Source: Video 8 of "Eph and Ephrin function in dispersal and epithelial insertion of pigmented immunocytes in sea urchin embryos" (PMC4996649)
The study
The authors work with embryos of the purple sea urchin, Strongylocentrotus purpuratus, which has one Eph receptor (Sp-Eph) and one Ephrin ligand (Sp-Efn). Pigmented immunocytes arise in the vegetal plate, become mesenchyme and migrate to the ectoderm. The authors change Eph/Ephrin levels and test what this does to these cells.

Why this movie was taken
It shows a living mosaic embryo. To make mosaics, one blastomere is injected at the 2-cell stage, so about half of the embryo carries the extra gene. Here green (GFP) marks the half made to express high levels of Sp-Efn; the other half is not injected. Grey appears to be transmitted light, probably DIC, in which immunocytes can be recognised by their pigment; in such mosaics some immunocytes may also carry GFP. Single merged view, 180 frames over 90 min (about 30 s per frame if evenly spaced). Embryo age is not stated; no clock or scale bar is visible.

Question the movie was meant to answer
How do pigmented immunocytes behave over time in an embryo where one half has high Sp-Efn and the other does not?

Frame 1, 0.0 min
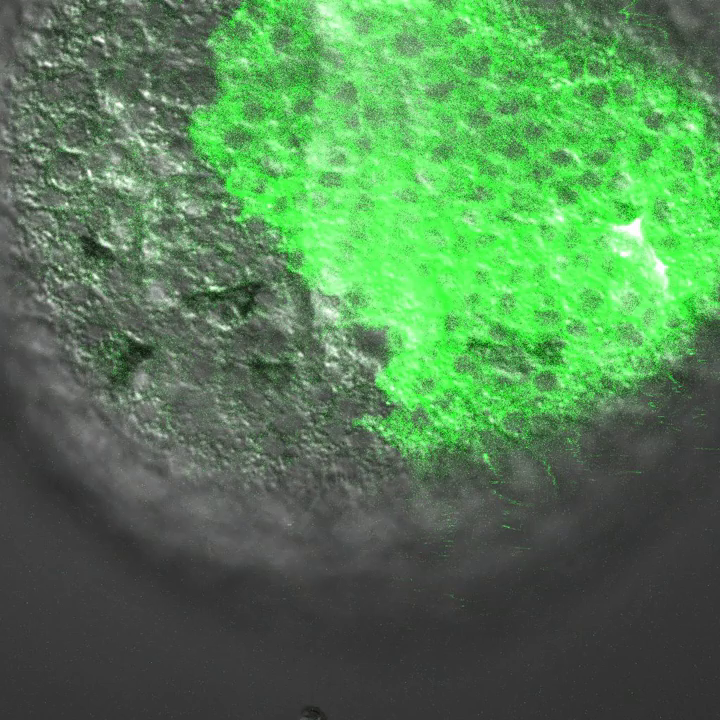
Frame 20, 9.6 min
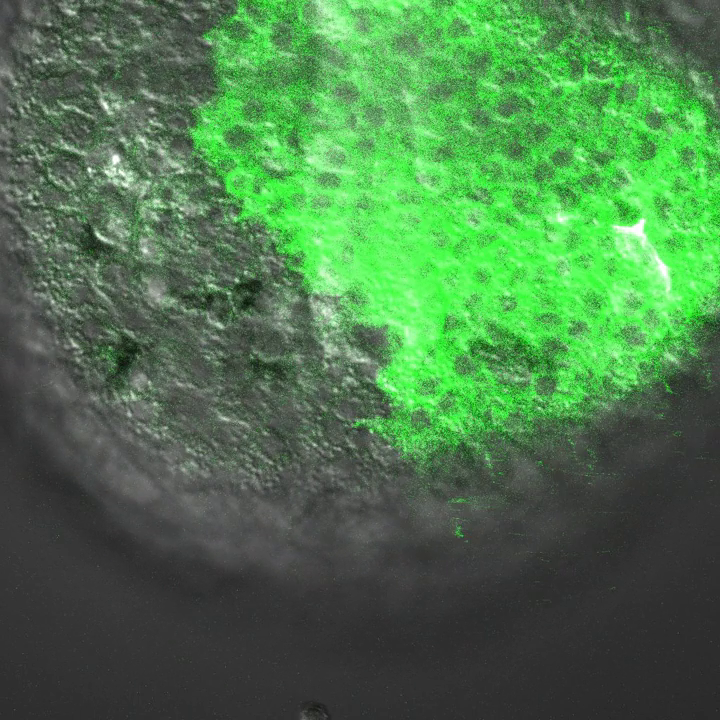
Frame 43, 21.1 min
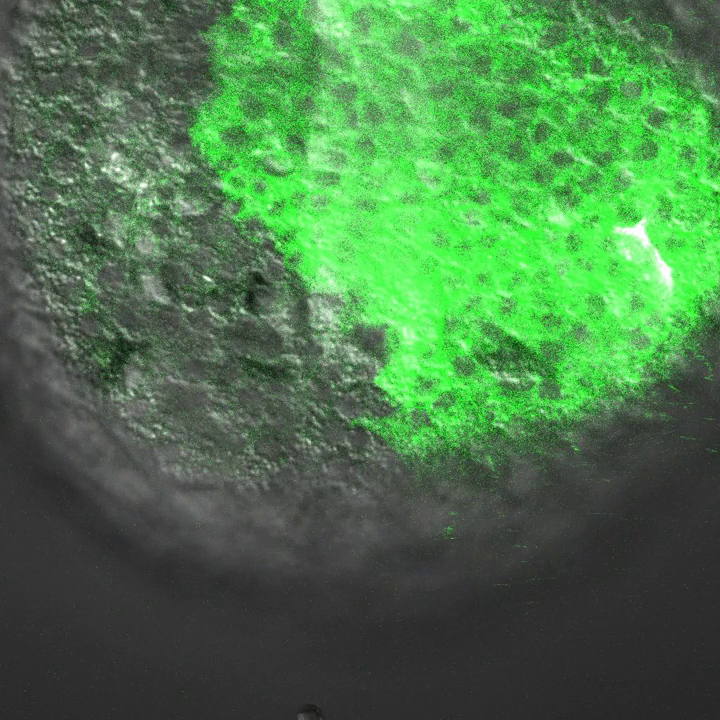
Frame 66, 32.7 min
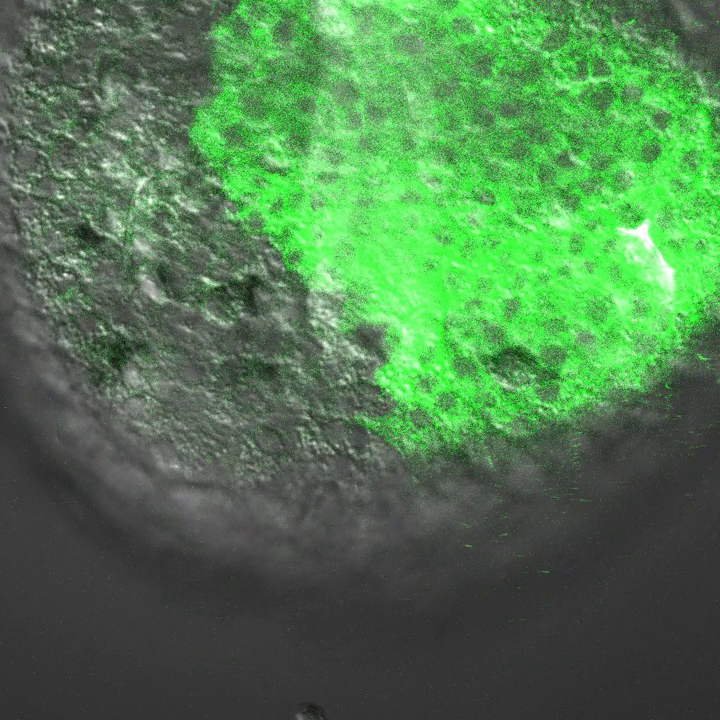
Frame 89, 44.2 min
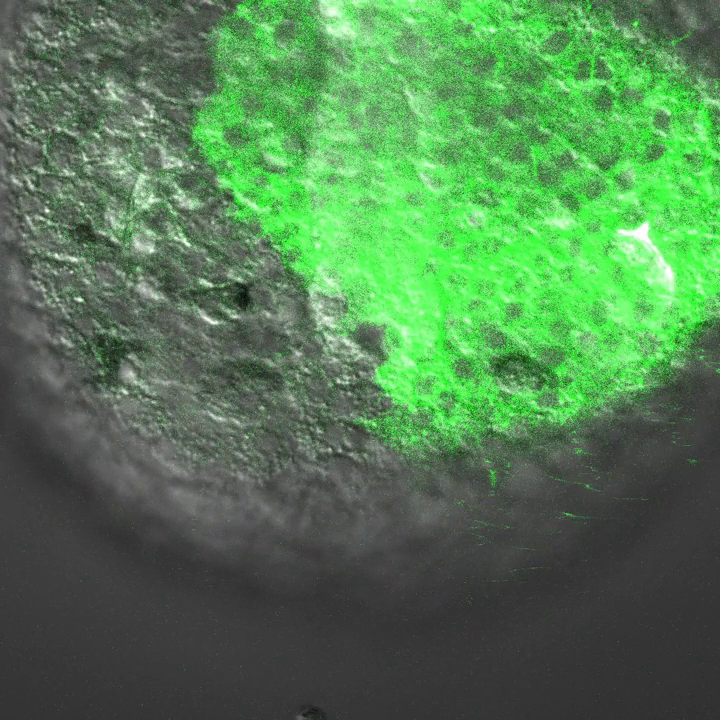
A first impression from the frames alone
Repeated compaction and re-extension along one retained axis around an anchored body. The frames show an extended arm early, a shorter form near 20 min, partial extension from about 24 min, a compact mass near 44 min and most compact at about 58-66 min, then extension again. The arm reappears on the same side each time while the border-facing end stays nearly fixed. This suggests a stored polarity or a physical track, and could serve local surveillance (inference). Pigment transport inside an unchanged outline could give the same appearance. The intervals are irregular, so a clock-like rhythm is not shown.

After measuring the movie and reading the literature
A pigmented immune cell reshapes without clear cycles
One pigmented immune cell in a sea urchin embryo keeps its dark arm mostly on one side while the arm fades and darkens twice in 90 minutes, but its body shifts away from the border and the film cannot show that the arm itself retracts and regrows.

Three tests needed for the full claim could not be run: a membrane outline of this cell, a perturbation, and a control mosaic movie. What is left is one cell with two episodes.

A pigmented immunocyte beside the high-Ephrin half begins with a dark arm pointing away from the border. The arm stays on that side in 11 of 12 bins, and its darkness falls and recovers twice, near 16 and 60 minutes. That is seen. Retraction of the arm is shown in 0 of 2 episodes. In the first, the zone next to the body empties while pigment remains further out. The second looks more like shortening. The claimed compact form at 44 minutes depends on threshold: a permissive outline is then 55-59 pixels long.

The body is not fixed. It moves about 20 pixels away from the border, of which up to 7 may be local tissue movement. GFP registration alone would have overstated the case.

The background is coarse, and 6 of 30 patches vary as much as the arm. But that comparison is weak, because an implanted on/off arm passed the swing criterion in only 15 of 30 places. By time course, 22 of 30 implants and 0 of 30 backgrounds followed the schedule. I therefore do not call the episodes noise; I say that the movie does not separate retraction from pigment movement.

Video 2 shows resolved granules rearranging, and 4 of 6 pigment seeds keep an axis without regular cycles. Against calling axis retention ordinary, neither of two Video 8 neighbours kept its side, one of them faint. Irregular shape change with pigment redistribution remains my preferred reading for this cell (0.6), as inference. True cycling gets 0.2. Video 5 shows a process at one site in another cell.

The paper already reports that inserted immunocytes move little while extending and retracting filopodia, repeatedly at one site in Video 5, and that cells in Video 8 do not move toward high Ephrin. Figs 1, 3, 4 and 5 show no time course of an arm. Surveillance-like pigment-cell motility and repetitive Langerhans dendrite movement are published. What might be new is one arm fading and recovering twice on one side; anchored body, full compaction and stored polarity are not established. Membrane imaging through depth would decide.

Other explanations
1. Membrane arm retracts and regrows along a stored axis or track. For: two recoveries on the same side; side kept in 11 of 12 bins while 2 of 2 neighbours changed; the positive control shows on/off arms can usually be followed in time (22 of 30). Against: episode 1 leaves distal pigment; arm present at 44 min with a permissive threshold; body moves. About 0.2 for true cycling in this one cell; stored polarity or a track is a further untested step.
2. Focus change plus oriented DIC texture. For: brightness and dark area change, texture near the arm axis, swing inside background (6 of 30 patches as large). Against: zone-specific change, and 0 of 30 backgrounds mimicked an on/off schedule at r>0.7, although that schedule was not fitted to the target's own times. About 0.15 as main cause, likely contributing.
3. Distal pigment belongs to a neighbour: a band at x 165, y 265-285 appears from about frame 36; but the arm is continuous at frame 1 and frames 51-81. About 0.05.
4. Efn-directed response: one cell moving away from the border is seen; direction by Efn is untestable here.
Green signal does not outline the cell and falls steadily.

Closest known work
Nearest: PMC4996649 (opened), same cell type and movie. Same: inserted cells stay put or move little and extend and retract processes, repeatedly at one site in Video 5. Left as possibly new: one cell's pigment-bearing arm fading and recovering twice on one side; not established as arm cycling.
PMC5660111 (opened, passages): surveillance-like pigment-cell motility without challenge; stellate-to-round change after bacteria. Differs: older larvae, no single-arm record in passages read.
PMC5457136 (opened, passages): same shape change and surveillance-like motility.
PMC2583051 (opened, passages): Langerhans cells, sessile with occasional repetitive dendrite movement (dSEARCH). Same kind of behaviour; different animal and fluorescent imaging.
PMC9555864 (opened, passages): dendrite retraction after RTN1A block; analogy only.

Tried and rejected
Thresholded length as sole measure: changes two- to three-fold with threshold. Fixed 165-180 deg sector: its low near 10 min is partly the arm shifting to 195 deg, so a best-ray measure was used. GFP as outline: none seen; the rank correlation of -0.23 is dominated by green decline and autocorrelated frames. Background swing as a verdict: weakened, since the implant control detected only 15 of 30 by swing. Whole-frame registration as proof of body movement: narrowed, since local tissue moves left up to 7 px. Video 2 length peaks as cycles: not counted because of tracking jumps and frame edge. Implants used frame-1 arm contrast, so fainter arms would be harder to detect.

